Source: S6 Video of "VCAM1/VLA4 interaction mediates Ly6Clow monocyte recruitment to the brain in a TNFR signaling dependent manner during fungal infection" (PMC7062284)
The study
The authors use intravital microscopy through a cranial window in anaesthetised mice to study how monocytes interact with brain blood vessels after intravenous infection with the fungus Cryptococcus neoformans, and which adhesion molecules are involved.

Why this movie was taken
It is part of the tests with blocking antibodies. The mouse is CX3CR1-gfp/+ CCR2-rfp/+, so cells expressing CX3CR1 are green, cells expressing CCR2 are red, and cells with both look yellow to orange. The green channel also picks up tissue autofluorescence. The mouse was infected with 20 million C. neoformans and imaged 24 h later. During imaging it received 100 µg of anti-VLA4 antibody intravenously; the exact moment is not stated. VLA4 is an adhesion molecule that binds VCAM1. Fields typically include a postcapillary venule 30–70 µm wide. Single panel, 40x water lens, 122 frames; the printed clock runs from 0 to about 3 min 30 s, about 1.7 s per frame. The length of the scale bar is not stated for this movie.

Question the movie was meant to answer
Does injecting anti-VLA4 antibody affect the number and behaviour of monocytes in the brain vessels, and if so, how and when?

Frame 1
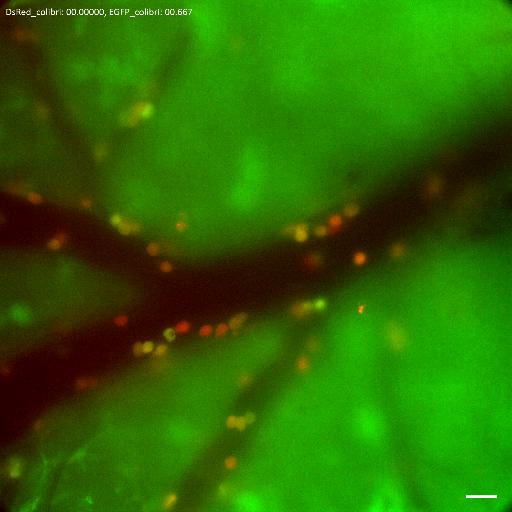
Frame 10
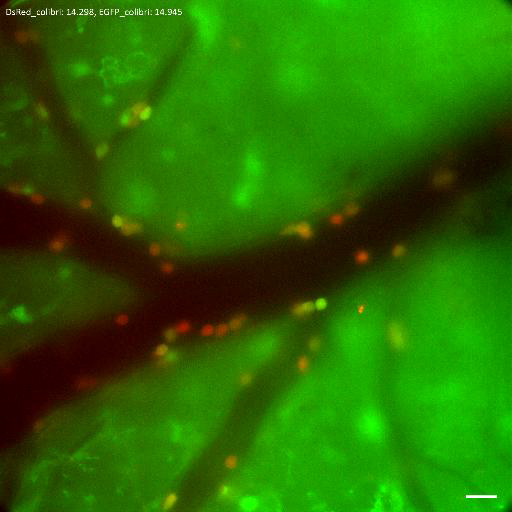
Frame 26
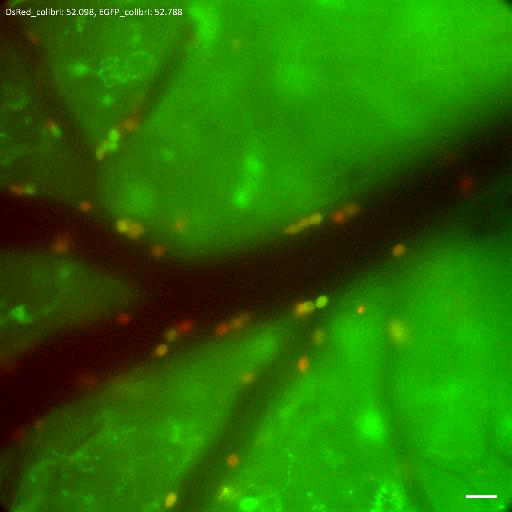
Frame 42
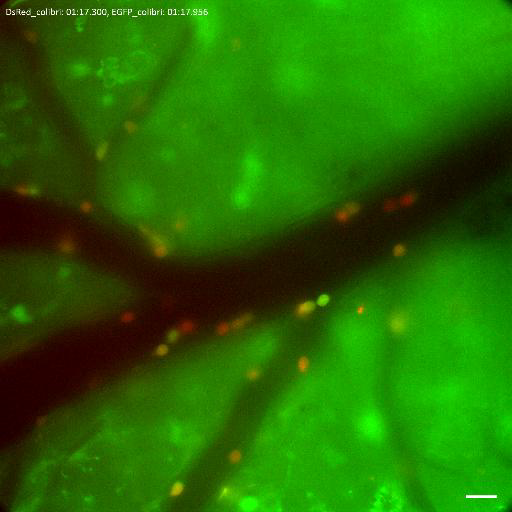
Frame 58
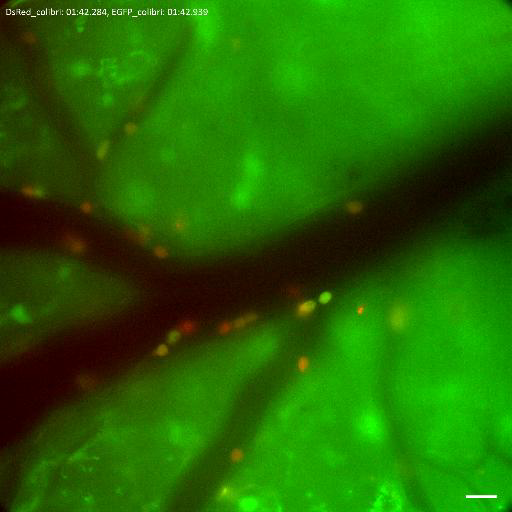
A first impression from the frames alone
Already-arrested monocytes of all reporter types are shed within about three minutes, without visible recapture. Seen: in a comparable focal region, roughly 40 wall-associated cells fall to about a dozen by 185 s. CCR2-rich, CX3CR1-bright and dual-reporter cells all leave. Known: VLA4-VCAM1 can support rolling and firm adhesion, and blocking is usually thought of as preventing new arrest. Inference: if the antibody is the cause, established arrest depends on bonds that keep turning over and need VLA4 to re-form, so blockade reverses adhesion within minutes. Injection time is unknown and there is no control antibody, so cause is not shown.

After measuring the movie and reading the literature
Blocking antibody strips stuck monocytes from brain venules
In one infected mouse given anti-VLA4 antibody, 25 of 38 immune cells stuck to the brain venule walls could no longer be followed there after three minutes and few were replaced, which the source paper already reports in words as the antibody having "wiped off" attached cells.

The movie has no injection mark, no baseline, no isotype in the same vessel and no measure of blood velocity, so it shows cells leaving but cannot itself show why.

What is seen: monocytes that had already stopped on infected brain venule walls let go. Of 38 stationary cells, 26 remain at 75 s, 15 at 145 s and 13 at 185 s. Spot counts agree, 42-49 falling to 13-17. Focus softens in the upper left and a few tracker losses are false, but among 26 bright cells outside that area 15 are clean losses, 1 is ambiguous and 10 stay.

Other movies mostly support an antibody effect. With the same detector 23 of 24 cells stay for 145 s in S4, and 34 of 35 for 75 s in S5. However, CD11a-deficient S7 keeps only 28 of 35 at 75 s without antibody, close to 26 of 38 here. Each is one mouse, with different labels or genotype. Diameter is steady, but shear could still have changed. Adding the paper's control-antibody groups, I put the antibody as main cause at about 80%. Turnover of VLA4-VCAM1 bonds is untested.

The first reader's wording needs narrowing. All three reporter classes lose cells in this one field, but unequally: red-rich keep 6/8, dual 3/15, green-rich 6/21; the difference fades when two doubtful spots are removed. Lasting recapture is rare, at most 2 of 13 final cells being new, but moving cells also become scarce, so binding failure and lack of supply are not separated. Loss is under way from frame 1, so injection cannot be dated. Leavers creep faster before release, but much of that is the release: 15/17 with the last frames, 12/17 and 11/17 without them.

The finding is already in the source paper, which says the antibody 'efficiently wiped off the attached monocytes' and cites this video, with counts in Fig 3D-F and flow cytometry in S10C. The nearest other paper, PMC5131904, shows immediate displacement of T cells from brain vessels by anti-LFA-1 plus anti-VLA-4, with isotype control. Patrolling monocytes detach at once after anti-LFA-1 (PMC5742122). Only the time course is left as new, from one mouse.

One caution: Fig 3D's 'After anti-VLA4' picture looks like the refocused plane of frames 111-122, and 'Before' like frame 1. Just before refocusing 13-17 red spots remain, and only 2 of 17 are found after it. The picture overstates clearance at three minutes; the 20-minute counts are independent of it.

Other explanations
1. Rise in flow or shear. Against: venule diameter steady (83-91 and 86-92 px to frame 110). Not excluded: diameter is not velocity, and moving cells are too sparse at 1.6 s per frame to give it. About 8%.
2. Ordinary turnover, or a preparation with weak adhesion. Against: S4 loses 1/24, S5 1/35. For: S7 (CD11a-/-) loses 7/35 without antibody, so instability alone is possible in this kind of recording, though there a firm-adhesion integrin is missing. About 7%.
3. Focus drift or bleaching as the main cause. Against: 15 clean losses of 26 among bright cells outside the defocusing area, with 10 neighbours staying bright. About 3%.
4. Non-specific effect of injection or Fc. The paper's control-antibody groups argue against; untested here. About 2%.
5. For the no-recapture part only: few cells arrive. Moving red spots drop from 2.4-6.9 per frame (frames 1-60) to 0-1.1 (frames 61-110), so failure to bind and lack of supply are not separated.

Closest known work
Nearest besides the source: PMC5131904 (opened). I.v. anti-LFA-1 plus anti-VLA-4 caused 'immediate displacement' of CD8 T cells arrested or crawling in brain vessels in experimental cerebral malaria, same place imaged 30 min before and after, with isotype control. Same: established luminal brain adhesion reversed by antibody. Differs: T cells, two antibodies.
PMC7062284 (source, opened): same movie and conclusion; no time course.
PMC5742122 (review, opened): LFA-1 blockade gives immediate detachment of patrolling monocytes; VLA-4 blockade alone ineffective in R848-treated arteries, but lowers patrollers a further 25% after LFA-1. Differs in integrin and vessel.
PMC8981853 (opened): anti-alpha4 18-22 h before imaging lowers rolling and adherent leukocytes in brain venules; not acute.
PMC6700124 (opened), PMC10151683 (opened), PMC10204262 (opened), PMC4102563 (opened): alpha4 in CNS adhesion or brain IVM; no acute detachment of already arrested monocytes in the passages read.
PMC3532418 (not opened, abstract): anti-VLA-4 blocks Ly6Chi entry into brain in West Nile virus infection.
Left as new: only the cell-by-cell time course with one antibody on monocytes (13/38 left at 185 s), in one mouse.

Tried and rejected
Onset of shedding as an injection mark: none; losses precede the 14 s clock gap. Flow from diameter (stable) and from moving cells (too sparse). Strong pre-release creep: weakened when the release frames are dropped, from 15/17 to 12/17 and 11/17. Reporter difference: not robust. Counting over frames 111-122: plane changed. S3: one frame per minute. Micrometres avoided, since bar length for this movie is unclear.

